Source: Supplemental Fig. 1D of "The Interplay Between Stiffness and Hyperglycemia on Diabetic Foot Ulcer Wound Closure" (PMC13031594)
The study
The authors build a 2D circular wound model of the diabetic foot ulcer using adult human dermal fibroblasts (HDFa) on fibronectin-coated PDMS. Substrates are about 57 kPa (normal plantar skin) or 90 kPa (diabetic), and glucose is about 5.5 mM (normal) or 11.1 mM (hyperglycemic). They test how stiffness and glucose affect wound closure and cell migration.

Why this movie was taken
It is one of four phase-contrast movies (1A-D), apparently one per condition. The caption does not name the condition; by panel order this is probably diabetic stiffness with diabetic glucose (DsDg), but that is unsure. Cells were grown to confluence around a 1 mm cylindrical PDMS mask, which was removed to leave a circular gap; imaging began after 2 h of equilibration. Single panel, 10x objective, no fluorescence shown. White dashed lines are probably the wound edges defined by the authors in ImageJ at 8 h intervals. Seven frames, printed clock 00:00 to 48:00 h (so about 8 h apart). Scale bar 500 µm.

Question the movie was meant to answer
How does the cell-free area change over 48 h in this condition, and at what rate?

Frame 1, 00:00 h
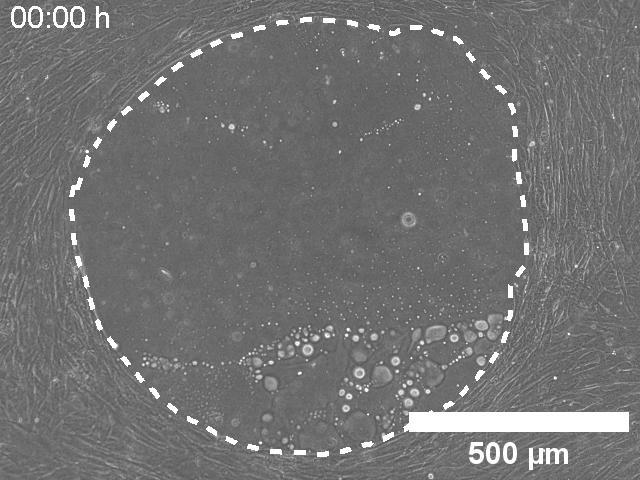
Human dermal fibroblasts, the cells that repopulate and rebuild wounded dermis, surround a gap they have not yet entered. In other work, such cells grip fibronectin through integrins, push out actin-driven lamellipodia and pull themselves forward with actomyosin. They migrate mostly as loosely coordinated individuals rather than as a tightly joined epithelial sheet. Substrate stiffness acts on this machinery through focal adhesions and contractility, while high glucose can alter metabolism and oxidative stress. The experiment asks how fast the cells fill the space under one such combination, probably diabetic stiffness with high glucose. Division could also contribute to filling.

At 0 h the sheet is confluent, and its long, spindle-shaped cells lie packed in parallel, many running along the margin, especially on the two flanks. That alignment probably arose as they grew against the mask, so many cells would have to turn to move inward. The gap is about 1 mm across, roughly 0.8 mm², and no clearly spread fibroblast is visible inside. Because the mask excluded cells rather than scraping them away, closure should mainly reflect release into free space, with little injury signalling. The rounded bodies on one side of the gap vary widely in size and lack processes, so they are probably droplets or mask residue, though some rounded cells cannot be excluded.

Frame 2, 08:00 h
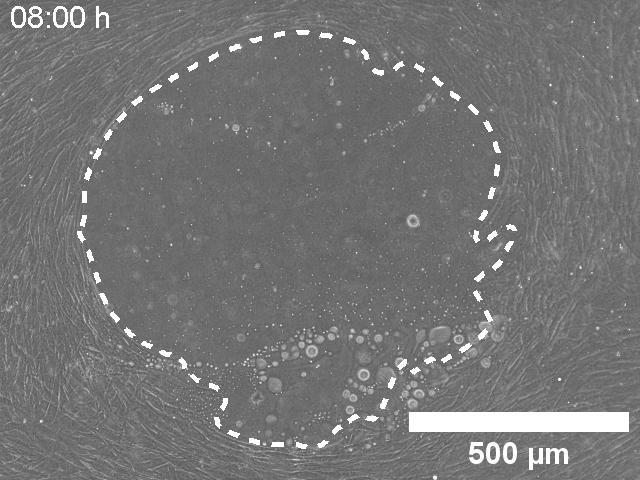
The fibroblasts have begun migrating into the gap, but unevenly. By the traced edge, the open area falls by roughly a fifth in 8 h, from about 0.80 to 0.65 mm². Much of the flank with the deep notch has advanced about 70-100 µm (9-12 µm/h), while the smooth opposite flank has gained only about 10 µm and in places nothing, once a small shift of the whole field is allowed for. Advancing cells still lie mostly along the curved margin, so much of the early gain is probably the aligned band shifting or spreading sideways. At the notch, a narrow projection points inward beside a lagging stretch, suggesting that a few cells have turned and lead locally, probably gripping the fibronectin coating.

The front also enters the droplet-rich zone from both sides, by about 80-110 µm, but moves less than 20 µm between them. The rounded bodies keep their arrangement, which favours attached residue over migrating cells. Residue may hinder adhesion there, or simply make the edge hard to trace. Division could add to filling, but no mitosis can be identified.

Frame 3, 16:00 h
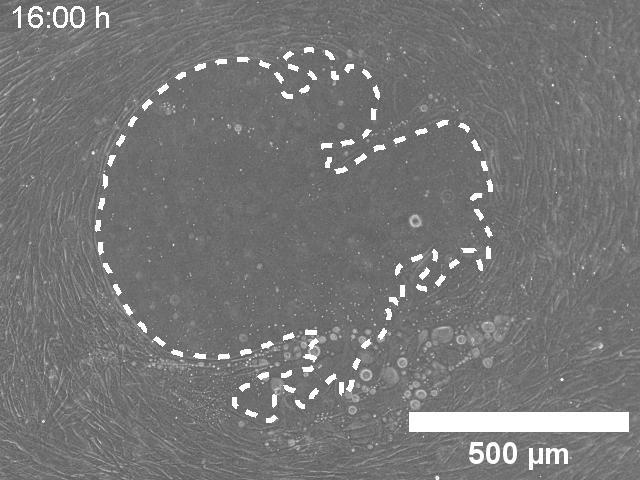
The fibroblasts now close the gap faster, mostly by a broad advance on the notched and droplet sides, with slender streams running ahead of it. By the traced edge, open area drops from about 0.65 to 0.46 mm². More than half of that loss lies in the droplet zone and the adjoining part of the notched flank, where the front moves in by up to about 200 µm, and about four fifths lies within 100 µm of the 8 h margin. The longest tongue covers little ground itself: it is about 280 µm long, its tip is about 220 µm from the nearest part of the old margin, and thin cells align along its axis. These cells have probably turned inward and polarized, with followers using the same path. The tongue follows a row of small particles that was already there at 8 h, and another stream follows the droplet arc, so surface texture or residue may guide them; in other work, grooves align human fibroblasts and direct their migration (PMC10709656).

Cells now occupy much of the droplet zone, which weakens the earlier idea that residue hinders adhesion there. The smooth flank gained only about 30 µm (4 µm/h), and its cells still run parallel to the edge. The earlier projection beside the notch did not persist as a leader: the notch filled while its tip fell back slightly.

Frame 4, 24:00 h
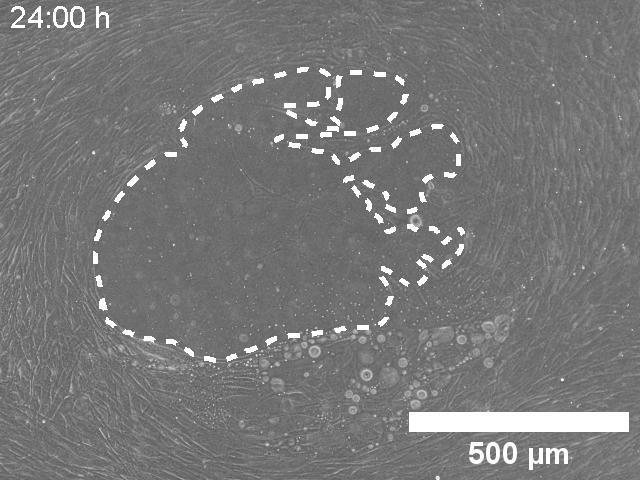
The fibroblasts now fill the gap partly by joining streams across it, though net closure slows: the traced open area falls from about 0.46 to 0.36 mm², roughly half the previous interval's loss. The long tongue's tip advances about 100 µm and splits in two, and cells link its side to the upper margin, sealing off a small pocket. A second stream grows from the flank past the isolated rounded body and slants toward the tongue, nearly meeting it. The body stays put and so is probably attached residue. Bridging lets cells invade a pocket from several sides.

The smooth flank is no longer uniformly slow: its upper part advances about 80-110 µm (10-14 µm/h), while its lower part stalls or slips back by up to about 45 µm. Bright, tightly bundled cells now lie just behind that lower edge, so it may have drawn back as the cells bunched together rather than merely lacking inward polarity. The traced edge has also passed most of the droplet zone. A thin cell with several long processes lies alone in the open space, with fainter thin outlines near it, which fits weak cell-cell coupling; the trace ignores these cells, so true coverage is slightly ahead of it.

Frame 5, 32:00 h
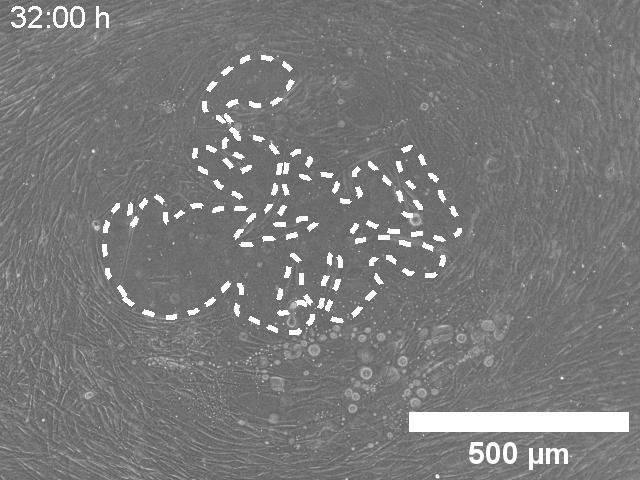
The fibroblasts are breaking the gap into connected pockets and filling it from all sides. By the traced edge, open area falls from about 0.36 to 0.2 mm², so net closure speeds up again after the previous slowdown. The pocket sealed by 24 h is now covered with spread cells, while the widened tongue has reached the upper part of the smooth flank, isolating a new pocket.

Streams are not permanent: the oblique one that reached from the isolated rounded body toward the tongue is gone, leaving open ground. Cells now approach that body from the upper margin instead, and another strand passes on its other side, which fits weakly coupled fibroblasts that make and break contacts. The stalled lower smooth flank has now advanced, by roughly 80-130 µm in places, so its delay was temporary; the middle of that flank gains only about 20 µm. Just inside it, a long thin cell already lies in open space, nearly parallel to the edge. From the droplet-side margin, thin single cells point inward, probably having repolarized toward free space. New bright rounded bodies at their base could be dividing or detaching cells.

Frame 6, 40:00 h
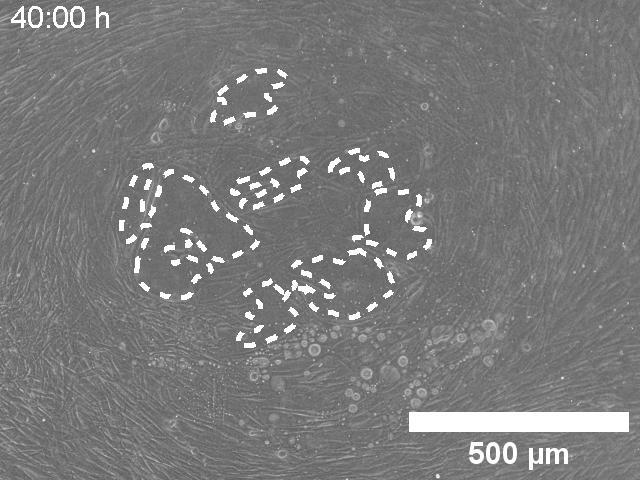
The fibroblasts now occupy the centre of the gap, leaving separate pockets around it. By the traced edge, open area falls from about 0.2 to 0.12 mm², a little over half the previous interval's loss in absolute terms. That slowing is what a shrinking space would give, since cells cover the same share of the remaining ground, about 43%, in both intervals.

Bridging cells have broadened into a central band of thin, elongated cells, largely aligned across the gap, probably with followers spreading along the first thin cells. The smooth flank keeps advancing, by about 40-70 µm, and a narrow strand now splits off a sliver of space beside it, probably built on the thin cell that lay there at 32 h.

Coverage is still reversible: the pocket beside this flank has opened upward by roughly 80 µm into previously covered ground, so cells probably withdrew or rearranged toward the new bands. Two bright rounded outlines lie side by side behind the upper margin, which could be daughters of a recent division, but no division is captured, so migration remains the better-supported driver of closure.

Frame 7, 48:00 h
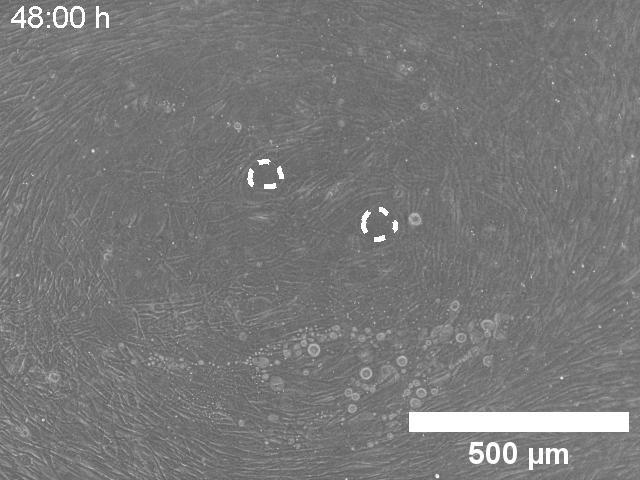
The fibroblasts have almost finished covering the gap. By the traced edge, open area falls from about 0.12 to 0.01 mm², leaving two pockets roughly 70 µm across and bringing closure to about 99%. The large pocket beside the smooth flank is now crossed by thin, spread cells. Cells entering from its rim and from the group already inside needed to cover only short distances: no point in any 40 h pocket lay more than about 65 µm from covered ground, so fragmentation probably helped this final step. The absolute loss is only slightly larger than in the previous interval, but it takes nearly all the space that was left, as short distances would allow.

Covering is not full repair: central cells look fainter and less uniformly aligned than the packed surrounding bands, so density and order probably lag. The paired rounded outlines are gone, fitting daughters that respread or cells that detached.

Overall, closure averages about 0.016 mm²/h, unevenly. This movie alone cannot assign that rate to stiffness or glucose.

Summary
Human dermal fibroblasts closed this gap by migrating into free space as loosely coupled, elongated cells, presumably through integrin grip on fibronectin. Contractility cannot be assumed to drive closure: in 2D gaps of 3T3 fibroblasts, inhibiting it sped closure (PMC4799373). At 0 h the cells formed a dense sheet around about 0.80 mm², aligned along the margin. By 8 h the notched flank and both ends of the droplet zone had shifted inward, while the smooth flank barely moved. By 16 h a broad front had crossed much of the droplet zone, and slender streams ran ahead, one about 280 µm long.

From 24 h, streams joined into bridges and split the gap into pockets. The lower smooth flank slipped back before advancing, some contacts broke, and covered ground reopened at 40 h, even as a central band of cells thickened. By 48 h cells covered nearly everything, leaving two small traced pockets. The newly covered centre still looked fainter and less ordered than the surrounding sheet. Division may have contributed, but no mitosis was confirmed.

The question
The movie answers this clearly for overall closure but only partly for rate. From the traced edges, the cell-free area is approximately 0.80 mm² (0 h), 0.65 (8 h), 0.46 (16 h), 0.36 (24 h), 0.20 (32 h), 0.12 (40 h) and 0.01 (48 h). That is about 43% closed at 16 h, 86% at 40 h and 99% at 48 h, averaging 0.016 mm²/h. Interval rates range from about 0.011 (32-40 h) to 0.024 mm²/h (8-16 h).

These estimates follow hand-drawn lines that ignore some lone thin cells, so late values are least certain. In the three companion movies no traced gap remained by 40 h (two) or 48 h (one), so this gap was the last to close. With one gap per movie and conditions unconfirmed, that cannot show an effect of stiffness or glucose.

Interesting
1. Two streams follow rows of particles present before cells arrived (0 and 16 h). Residue or surface texture may guide them, as grooves guide human fibroblasts (PMC10709656). Confidence is low: companion gaps without such rows also form streams, so rows are not required. Test: pattern particle lines and track stream direction.

2. Bridging splits the gap, yet bridges break and ground reopens (24-40 h). Fragmentation could speed the last step by leaving only short distances, while weak coupling makes gains reversible. Companion gaps also break into pockets. Bridging is clear; its benefit is a guess. Test: track labelled cells at minute intervals and compare with simulations without bridges; N-cadherin knockdown did not impede closure of 3T3 gaps in 3D (PMC4799373), but its role here is untested.

3. The smooth flank, whose cells lie along the edge, gains only about 40 µm in 16 h, whereas other margins advance far more. Tangential alignment may delay inward polarization. The lag is clear, but alignment alone cannot explain it, because the fast margins also start aligned. Test: pattern cells parallel or perpendicular to the edge, image Golgi position and focal adhesions, and block division to separate its contribution.

